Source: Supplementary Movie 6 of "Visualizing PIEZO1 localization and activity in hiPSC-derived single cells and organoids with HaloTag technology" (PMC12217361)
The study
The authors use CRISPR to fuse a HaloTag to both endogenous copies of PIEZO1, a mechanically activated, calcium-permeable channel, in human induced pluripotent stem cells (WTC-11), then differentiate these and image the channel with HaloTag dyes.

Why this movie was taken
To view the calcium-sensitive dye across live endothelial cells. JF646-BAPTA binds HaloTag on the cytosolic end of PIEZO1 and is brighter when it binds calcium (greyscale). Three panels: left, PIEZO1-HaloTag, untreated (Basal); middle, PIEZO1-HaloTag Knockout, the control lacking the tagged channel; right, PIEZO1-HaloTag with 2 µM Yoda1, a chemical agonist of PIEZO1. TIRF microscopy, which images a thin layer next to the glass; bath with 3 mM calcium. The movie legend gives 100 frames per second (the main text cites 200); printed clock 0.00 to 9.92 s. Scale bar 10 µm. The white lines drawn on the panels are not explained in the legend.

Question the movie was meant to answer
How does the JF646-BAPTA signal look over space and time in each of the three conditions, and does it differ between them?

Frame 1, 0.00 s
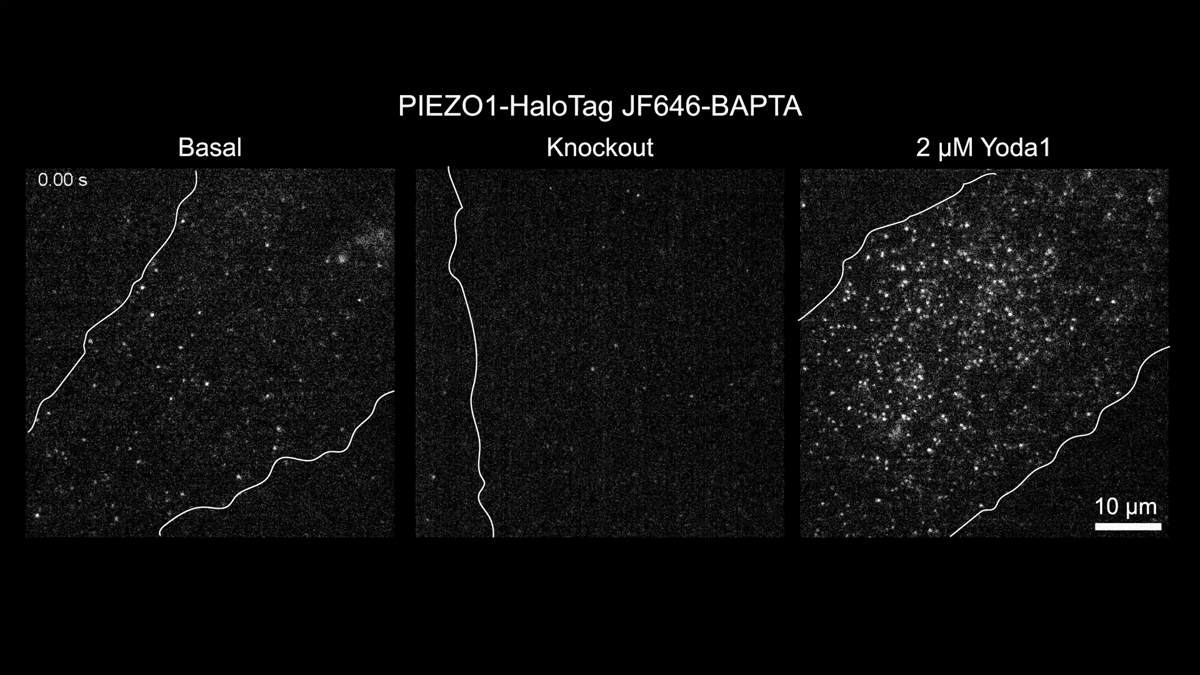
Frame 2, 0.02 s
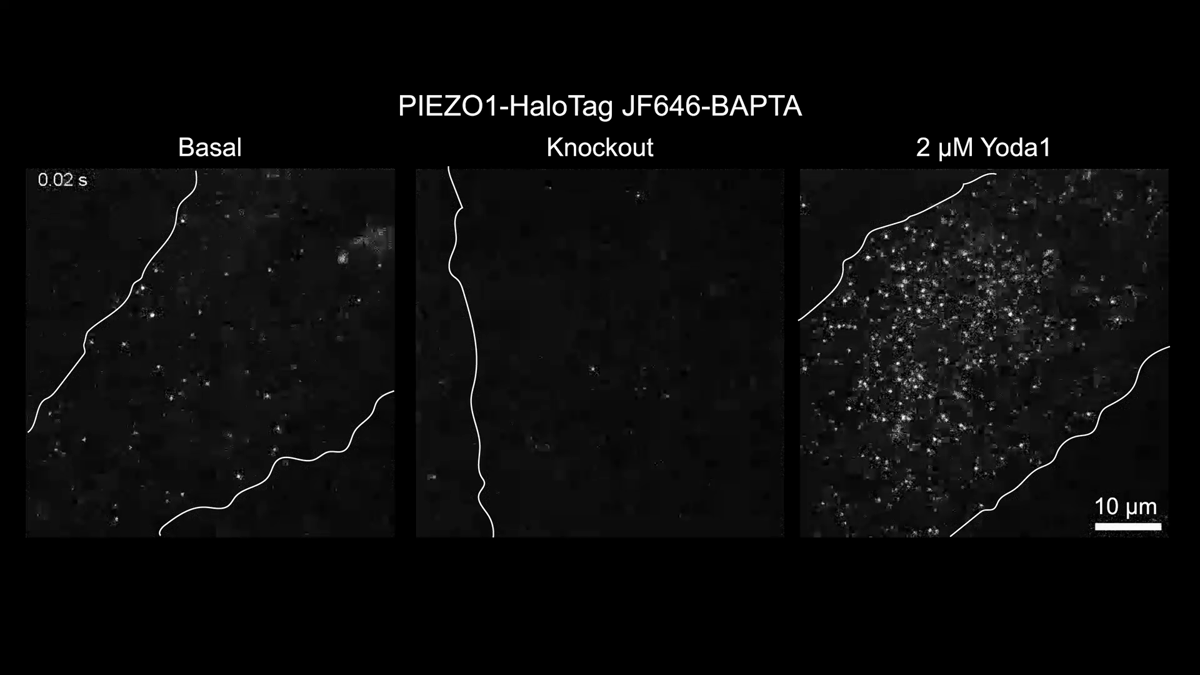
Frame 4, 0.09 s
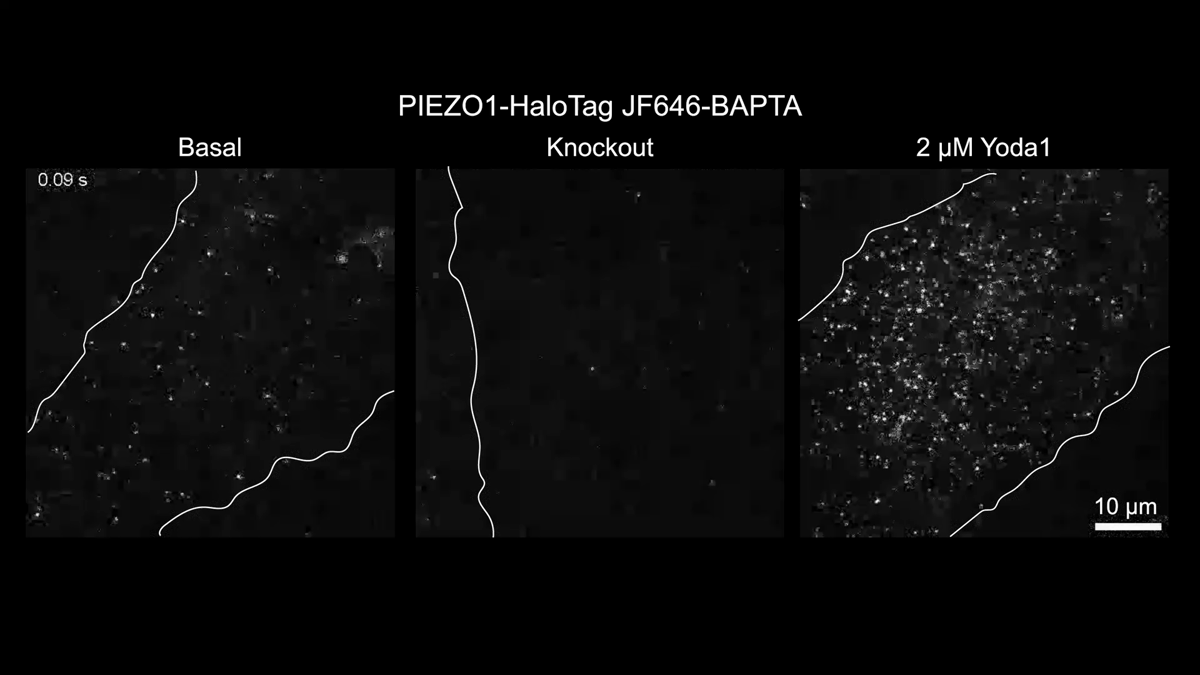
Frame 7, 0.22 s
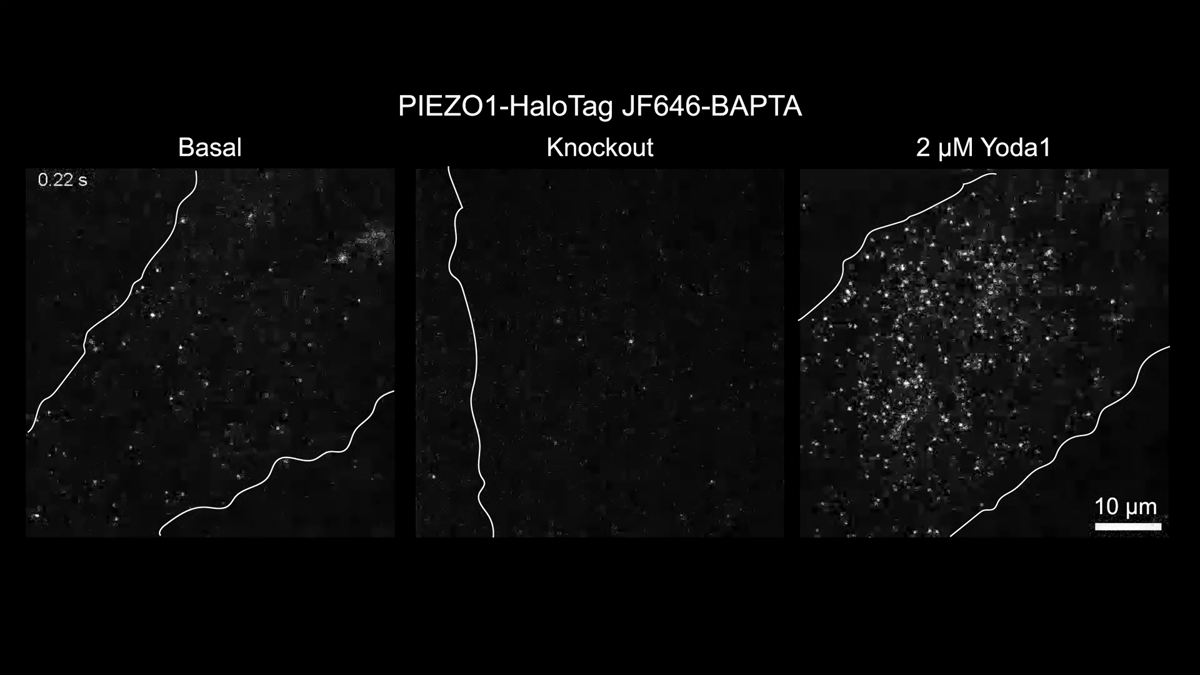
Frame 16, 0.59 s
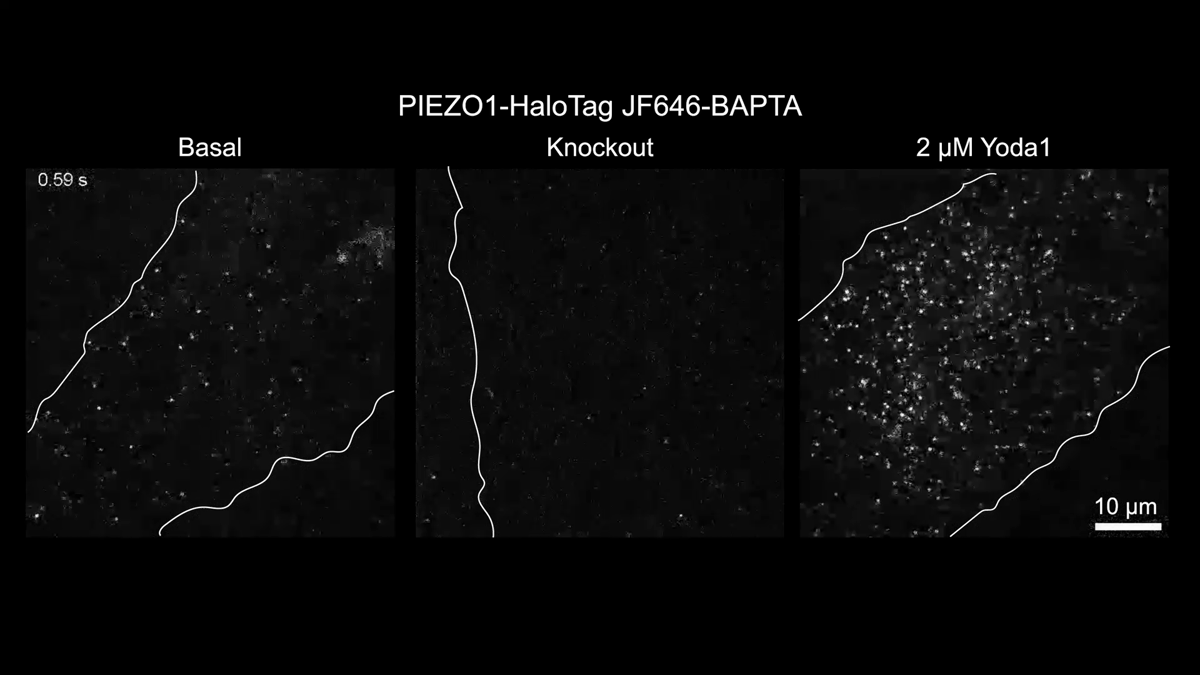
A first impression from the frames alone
Yoda1 raises how many PIEZO1 puncta are lit, but not clearly how bright they are or how long they last. My earlier counts gave about five times more puncta per area with Yoda1, while brightness and persistence were similar (about half still in place after 0.25 s, about 40% after 1 s, in both cells). Yoda1 is known to stabilise the open state and slow inactivation, so longer or brighter signals would be the simple expectation. Inference: Yoda1 may bring otherwise silent channels into activity. Alternatively, dwell time may be set by JF646-BAPTA blinking, so that only the number lit reports calcium. A third option is that this cell simply has more channels at the glass. The flattening of persistence between 0.25 and 1 s also suggests a short-lived and a long-lived population shared by both conditions.

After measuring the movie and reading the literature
Yoda1 lights more PIEZO1 spots; duration unsettled
In the one treated and one untreated cell shown, the drug Yoda1 goes with about five times more lit PIEZO1 spots of similar brightness, mainly because more places light up, while newly lit spots stay on somewhat longer by some measures and no longer by others.

First, what could not be tested: there is one cell per condition, no before-and-after record, no marker of total channels and no blinking control, so cause and mechanism are inferred. One test went against my own earlier reading and is reported below.

PIEZO1 channels tagged with a calcium dye appear as lit spots in this TIRF movie. The first reader saw about five times more spots with Yoda1, without clear change in brightness or persistence.

The count is right: 0.027 lit spots per µm2 untreated, 0.003 in the knockout and 0.128 with Yoda1. Detected amplitudes are similar, median 43.2 and 43.3, with unknown display scaling. The persistence values also reproduce after correcting for chance overlap: 0.56 and 0.57 at 0.25 s, 0.44 and 0.43 at 1 s.

Whether lit episodes are longer depends on the measure. For: newly lit bright spots, followed frame to frame, last 0.36 s untreated and 0.58 s with Yoda1, against 0.36 s in a crowding-matched overlay of the untreated cell. Fourteen almost always-on sites hold 27% of untreated lit time, and removing such sites from both cells separates 1 s persistence, 0.27 against 0.34, at the lower threshold. Against: the higher threshold shows no separation, long nearly still runs have a median of 0.46 s in both, and fixed-site runs differ only 1.1-1.2-fold at the higher threshold. I had inferred a 1.5-fold rise in lit fraction per site. The overlay control shows that crowding supplies part of it, and at the higher threshold it is gone.

What holds in all four settings is more active sites within 10 s, 3.0 to 4.6-fold. That fits more channels opening under Yoda1, but also simply more channels in that cell. It does not show that those channels were silent before.

The source paper already reports the density rise, 0.07 to 0.22 per µm2 in 12 and 11 cells, a slight brightness shift, and more lit time in 21 selected puncta per condition (Fig. 3, Supp. Figs 8-10). Movies 7 and 8, one chosen punctum each, agree: lit in 11% and 83% of the trace. Bilayer work shows Yoda1 lengthening openings from 13 to 55 ms, which is near or below one exported frame here. The dye itself blinks on a 0.1 to 1 s scale, so on-times here are not channel open times.

I conclude that the count is real and published, that equal brightness is weakly supported, and that 'no longer' is neither shown nor excluded in this pair. The only unreported piece is the share taken by number of sites, and it needs the raw videos.

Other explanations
1. Recruitment with no change in duration (first reader), about 0.2. For: active sites carry most of the rise in all four settings, occupancy not robustly changed; raw persistence equal. Against: tracked runs longer with non-overlapping intervals in most settings; paper's all-points histograms. A site first lit within 10 s need not have been silent before, so 'recruitment' and 'higher opening rate' cannot be told apart.
2. More channels at the glass in this Yoda1 cell, about 0.2 as the main cause in this pair. For: no total-channel marker; a simple scaling of site number is what it predicts, and this is most of what I see. Against as a general cause: 0.07 vs 0.22 per µm2 in 12 vs 11 cells, below the 0.34 total.
3. Dye blinking or bleaching limits on-times in both cells, about 0.3 as a contributor, not exclusive. For: JF646-BAPTA blinks with bright times 89 and 609 ms at saturating calcium, 217 and 1030 ms in intact cells, the range seen here; it could hide gating changes. More bound dyes per lit channel could also lengthen apparent runs. Against as sole cause: it does not explain more sites.
4. Longer Yoda1 runs from crowding, about 0.15. Against: overlay control and density strata. For: crowding did inflate site occupancy, and the overlay is less clustered than the Yoda1 cell.
5. Codec smear: knockout spots fall to 0.30 at 0.08 s, so not the long tail; may blur short runs.
6. Two shared populations: flattening is real but mobile/immobile channels, burst clustering or always-on sites would each give it; not resolved.

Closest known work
Nearest: PMC12217361 (source, opened), which already gives the density rise and more lit time. Left as new: only that in this one pair the rise is mostly in number of active sites, with a modest and measure-dependent change in run length.
PMC4456433 (Syeda 2015, opened): open time 55 ms with Yoda1 vs 13 ms without, closed times unchanged, in bilayers; same direction as longer runs, differs in purified mouse channel and different bilayers for the two arms.
PMC5966384 (opened): Yoda1 leaves single-channel conductance unchanged; agrees with similar lit amplitude; patch clamp, overexpressed channel.
PMC13192893 (2026 preprint, opened): JF646-BAPTA blinking on Orai1 confounds gating, mentions the PIEZO1 work; different channel.
PMC8346046 (opened): Yoda1 activates native Piezo1 in K562; no on-time comparison in the passages read.
PMC10769387 (opened): preprint of the source. PMC6685976 (opened): traction-evoked flickers, no Yoda1 match.

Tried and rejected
Withdrawn: my claim that per-site occupancy rises 1.5-fold; the density-matched overlay and threshold 32 remove it. Duplicate frames: none. Keyframe artefact: only frame 1, left out of the tracking and persistence. Saturation: about 1%. Crowding as cause of equal persistence: rejected by local chance correction, isolated puncta and overlay. Crowding as cause of longer tracked runs: not supported by overlay or density strata. Always-on basal sites as debris: none outside the basal cell in 362 µm2, and none above 50% occupancy inside the knockout cell; but the glass beside the knockout cell has such spots at 0.0078 per µm2 (258 µm2), similar to the basal cell's 0.008 sites per µm2 above 75%, so debris under the basal cell is not excluded.

